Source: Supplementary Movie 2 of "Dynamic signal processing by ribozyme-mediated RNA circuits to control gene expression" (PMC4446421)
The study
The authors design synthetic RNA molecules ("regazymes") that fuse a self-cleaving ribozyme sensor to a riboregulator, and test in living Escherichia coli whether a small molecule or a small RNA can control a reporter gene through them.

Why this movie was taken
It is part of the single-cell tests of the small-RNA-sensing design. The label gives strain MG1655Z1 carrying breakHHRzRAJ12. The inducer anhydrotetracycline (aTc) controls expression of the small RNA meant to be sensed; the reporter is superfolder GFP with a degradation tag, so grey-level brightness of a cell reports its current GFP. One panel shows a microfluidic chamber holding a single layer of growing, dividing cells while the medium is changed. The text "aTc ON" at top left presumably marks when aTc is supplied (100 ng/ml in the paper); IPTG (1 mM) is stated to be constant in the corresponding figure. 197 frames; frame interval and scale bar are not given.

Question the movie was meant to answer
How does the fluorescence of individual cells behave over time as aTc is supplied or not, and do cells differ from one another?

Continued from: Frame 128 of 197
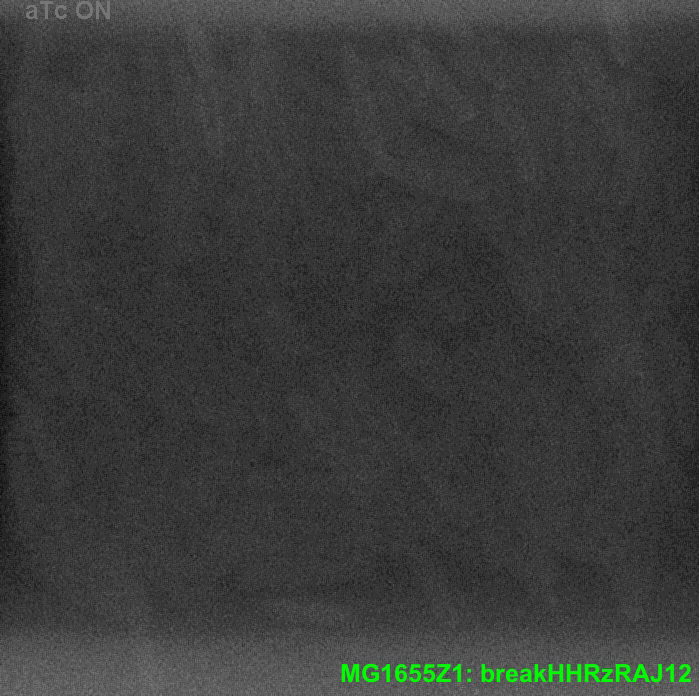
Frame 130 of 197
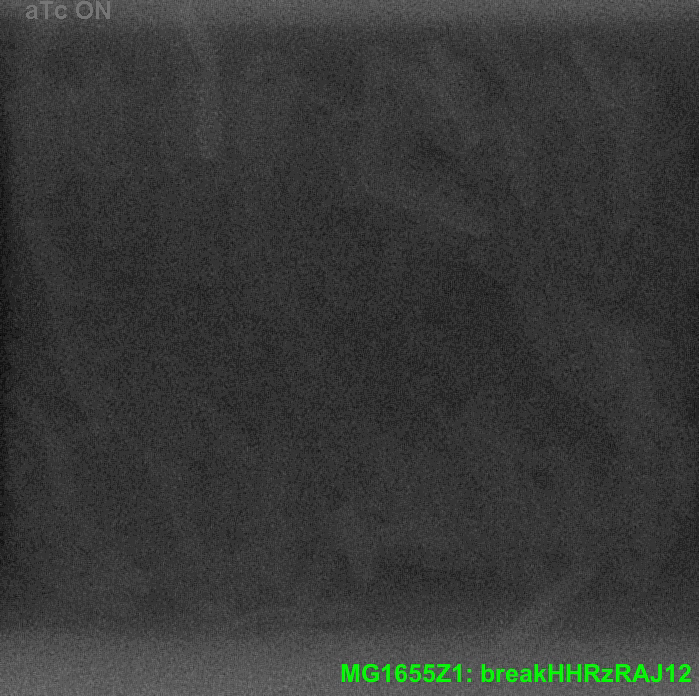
The circuit still gives no clear reporter response while aTc remains on. TetR should be released throughout, but no cell body brightens steadily over these frames, and the packed layer stays dimmer than the aTc-containing medium at the openings. Either little small RNA is being converted into open GFP mRNA, or proteolysis and growth dilution remove GFP about as fast as it is made; defocus could also hide a modest gain.

Cell movement is easier to follow than expression. One faint rod persists at an opening with its inner end almost fixed, and it is only slightly more distinct. Nearby, the inner end of an oblique cell or file moves deeper into the chamber, so growth probably pushes or extends some cells inward as well as outward. At the opposite opening, faint rods change position and angle in each frame, and an oblique one now lies across the edge. That turnover suggests the layer is still growing, although individual cells cannot be matched confidently between frames.

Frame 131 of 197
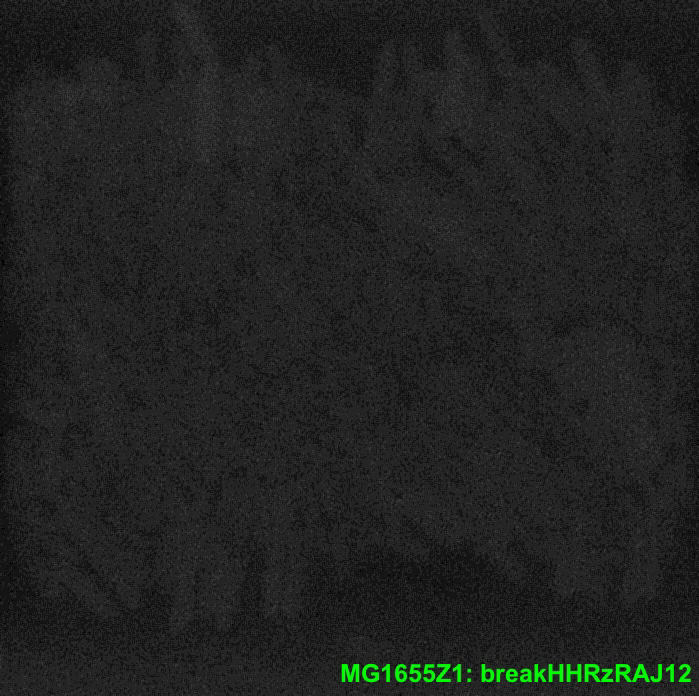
The cells have just lost aTc for the third time, so TetR should be closing the small-RNA promoter again, but this one-frame dimming mainly reports the medium change. The bands along both openings vanish with the label, and contrast reverses: the packed cells, which looked darker than the aTc medium, now stand above it. Their lead over a cell-free pocket is about what it was over a gap earlier in the pulse, so the layer does emit a weak signal of its own that outlasts the medium's aTc. It could be GFP from this pulse, autofluorescence or aTc still held by the cells, and one frame cannot tell which.

With the medium dark, the ends of many rods can be seen projecting at both openings, so the chamber is still well filled, apart from a dark, probably cell-free pocket near one opening. The long rod at the opposite opening stays in place and brighter than the medium, which confirms it as a cell or file. The oblique rod that lay across the edge one frame before is gone; rods there turn over in every frame, so it was probably carried off.

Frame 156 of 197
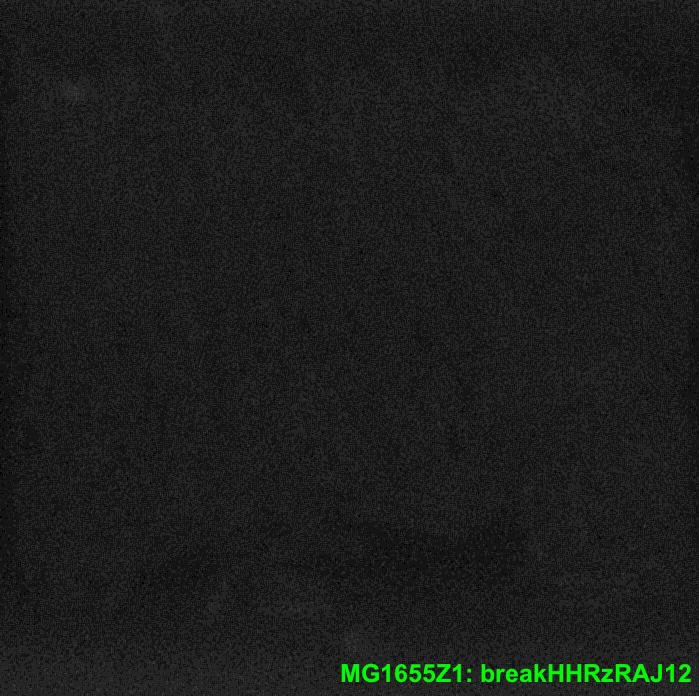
The circuit has probably returned to its off state for a third time. Most of the layer's lead over the medium is lost within two or three frames of aTc removal, then stays flat. Steady autofluorescence alone would not fade like this while cells remain. The lost signal may have been tagged GFP, cleared by proteolysis once small RNA and freed riboregulator ran down; growth dilution alone would be too slow. However, aTc held in or between cells could wash out as quickly, and these frames cannot separate the two. No cell stands out as a slow decayer, in keeping with the weak third response.

The layer still outshines a dark, probably cell-free pocket at one opening, so a little autofluorescence or leaky GFP may persist. Faint rods at both openings keep changing position and angle, probably through growth. One small spot near a corner instead stays put. The same spot was there in the earlier periods without aTc, while the cells around it were replaced, so it is probably a fixed mark or debris on the device and not a cell.

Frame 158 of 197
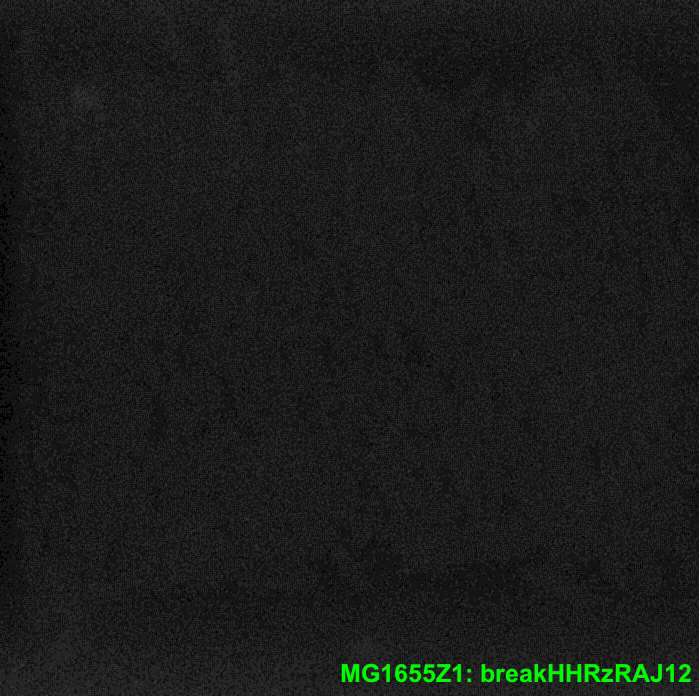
The circuit remains off. No aTc label returns and no cell rises above the faint baseline, as expected if TetR still represses the small RNA and the blocked ribosome-binding site allows little GFP translation. The lack of any delayed rise also gives no sign that the third pulse left a lasting response, although weak expression could lie below detection.

The faint layer is still rearranging. Rods beside one opening are lost from view, a different oblique one appears closer to a corner, and it too is gone a frame later. The inner border of the dark, probably cell-free pocket there shifts toward the opening, so growing neighbours are probably filling it. At the opposite opening a new dark patch may mark cells that were expelled, but contrast is too low to be sure.

The small spot near the corner shifts together with the chamber wall and a second spot, which means field drift rather than growth. This supports its being part of the device or stuck to it.

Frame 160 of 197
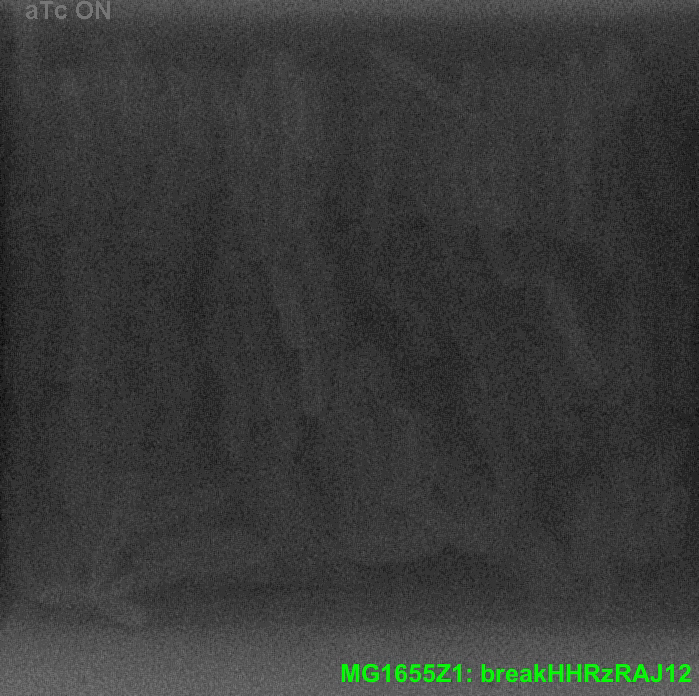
The cells have met aTc for a fourth time, so TetR should be releasing the small-RNA promoter again, and the layer responds in the same two steps as in earlier pulses. First, as the label returns, the whole field lifts and the medium along both openings glows, while the cells are still diffuse. One frame later that medium is no brighter, yet files and single rods inside the chamber gain signal and stand out, including an oblique rod well inside the layer.

A rise confined to cells is what early reporter translation would produce, but it comes within a frame or two at every switch, so aTc diffusing into the packed layer and binding in the cells is at least as likely, and improved focus could add to it. The files also outshine the dark pocket beside one opening, which should now contain aTc medium. The streaks seen at earlier aTc switches were therefore probably weak cells more than medium between them.

At one corner, crossed rods lie over the opening's edge, probably displaced by growth.

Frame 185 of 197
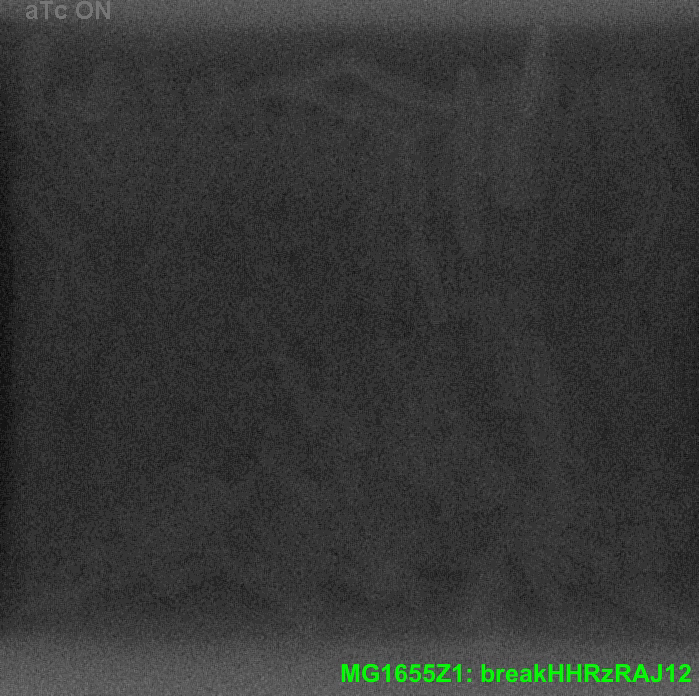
The cells respond to the fourth aTc exposure with another modest, short-lived rise, which continues the gain seen just after the switch. Signal climbs over roughly the first third of the interval in many rods while the medium bands stay nearly steady, as expected if freed riboregulator allows some GFP translation. Outlines sharpen at the same time, so better focus contributes. One group of side-by-side files becomes brightest, perhaps through shared ancestry, but no cell approaches the earlier filament.

Most rods then fade although aTc is still present. This repeats the third pulse, making a chance loss of a few bright cells a less sufficient explanation. Proteolysis and growth dilution overtaking synthesis could produce it, but softer outlines and possible bleaching prevent a firm claim of adaptation.

Rods lying crosswise near one opening are displaced and dark pockets open and partly refill, while bright rods gather at the opposite opening and one projects through it. Growth and expulsion are therefore probably still changing which cells are sampled.

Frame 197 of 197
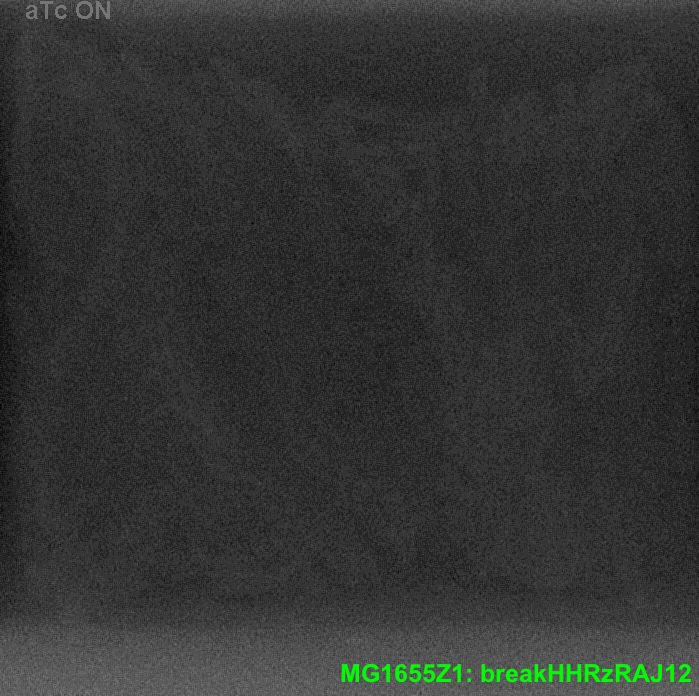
The circuit ends the movie without a strong response. aTc is still present, so TetR should be released, yet most cells stay weak and slip slightly further toward background. Production of GFP evidently does not outpace proteolysis and growth dilution by much. The medium at one opening dims a little too, so uneven light or focus may add to the fading.

One rod beside a side wall stands out modestly and travels steadily toward an opening over several frames, probably pushed by growing neighbours. It is lost from view before reaching the opening, so dimming, defocus or rapid expulsion could each explain its end. At the opposite opening, the projecting rod retreats and is no longer seen, while the crosswise file shifts and a dark, probably cell-free strip widens.

Across four labelled exposures, the cells show weak, uneven gains, with the filament and two short cells of the second pulse exceptional. Signal falls after aTc removal fit reversibility of the circuit, but they also fit loss of aTc's own fluorescence, and the movie ends before a fourth shutdown could be tested.

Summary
These *E. coli* carry an RNA relay. aTc releases TetR, so a small RNA can be made; by design it triggers regazyme self-cleavage, and the freed riboregulator opens GFP mRNA for translation. Proteolysis and growth dilution then remove GFP. No frame interval is given, so times are frame numbers; early files stretch about 11% per frame, roughly one doubling in 6-7 frames.

The aTc label is on in frames 10-16, 46-74, 103-130 and 159-197. The medium glows with it, and glows equally in unlabelled frames 1-2, so the movie probably opens in aTc, which is removed at frame 3. At each later switch the layer gains most of its signal within two or three frames and loses it as quickly on removal. In the second pulse a short cell became the brightest of all (frame 62) and was dim one frame later; its neighbour peaked at frame 68 and then faded; a filament brightened through frame 74, dimmed after aTc removal and was probably expelled. In the third and fourth pulses modest rises faded while aTc remained.

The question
The movie answers partly. Cells differ: some files outshine their neighbours in frames 1 and 17, and two short cells and one filament stand far above the rest in frames 57-74. Signal follows aTc, with gains during exposure and near-background layers by frames 43, 100 and 156. This fits reversible control.

It does not establish the size or timing of GFP induction. aTc itself appears fluorescent, the layer follows it within a few frames, and expulsion changes which cells are sampled. Tagged GFP can decay within minutes [PMC9097571], so the fast fall does not rule GFP out; growth dilution is too slow to explain it. By frame 197 most cells are faint despite aTc. Without a reporter-free control or tracked lineages, true expression differences cannot be separated from these effects.

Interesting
First, during aTc the cells have bright rims. The rims outlast the medium's glow by about a frame (frame 3), then vanish, leaving filled rods; the filament loses its rim without changing width. In the paper's theophylline movie, where the medium does not glow, cells look evenly filled. Tetracycline fluoresces more strongly as it crosses membranes [PMC4366164], so part of the apparent reporter signal is probably aTc in the envelope, though refocusing is not excluded. Pulsing aTc through GFP-free cells at fixed focus would test it.

Second, the brightest cells barely grew. The two short cells kept their length and the filament gained under 1% per frame. Slow growth may retain GFP, or damaged cells may accumulate aTc. The short cells' drops while aTc was present, at first without the rest of the layer dimming, suggest leakage more than regulation; this is a guess. A constitutive second reporter and a dye for broken membranes would help.

Third, signal fell before aTc removal in the third and fourth pulses. RNA supply or translation might decline, but bleaching, defocus and cell loss compete; confidence in adaptation is low. Longer pulses with varied illumination, autofocus, lineage tracking and small-RNA measurements would distinguish these.

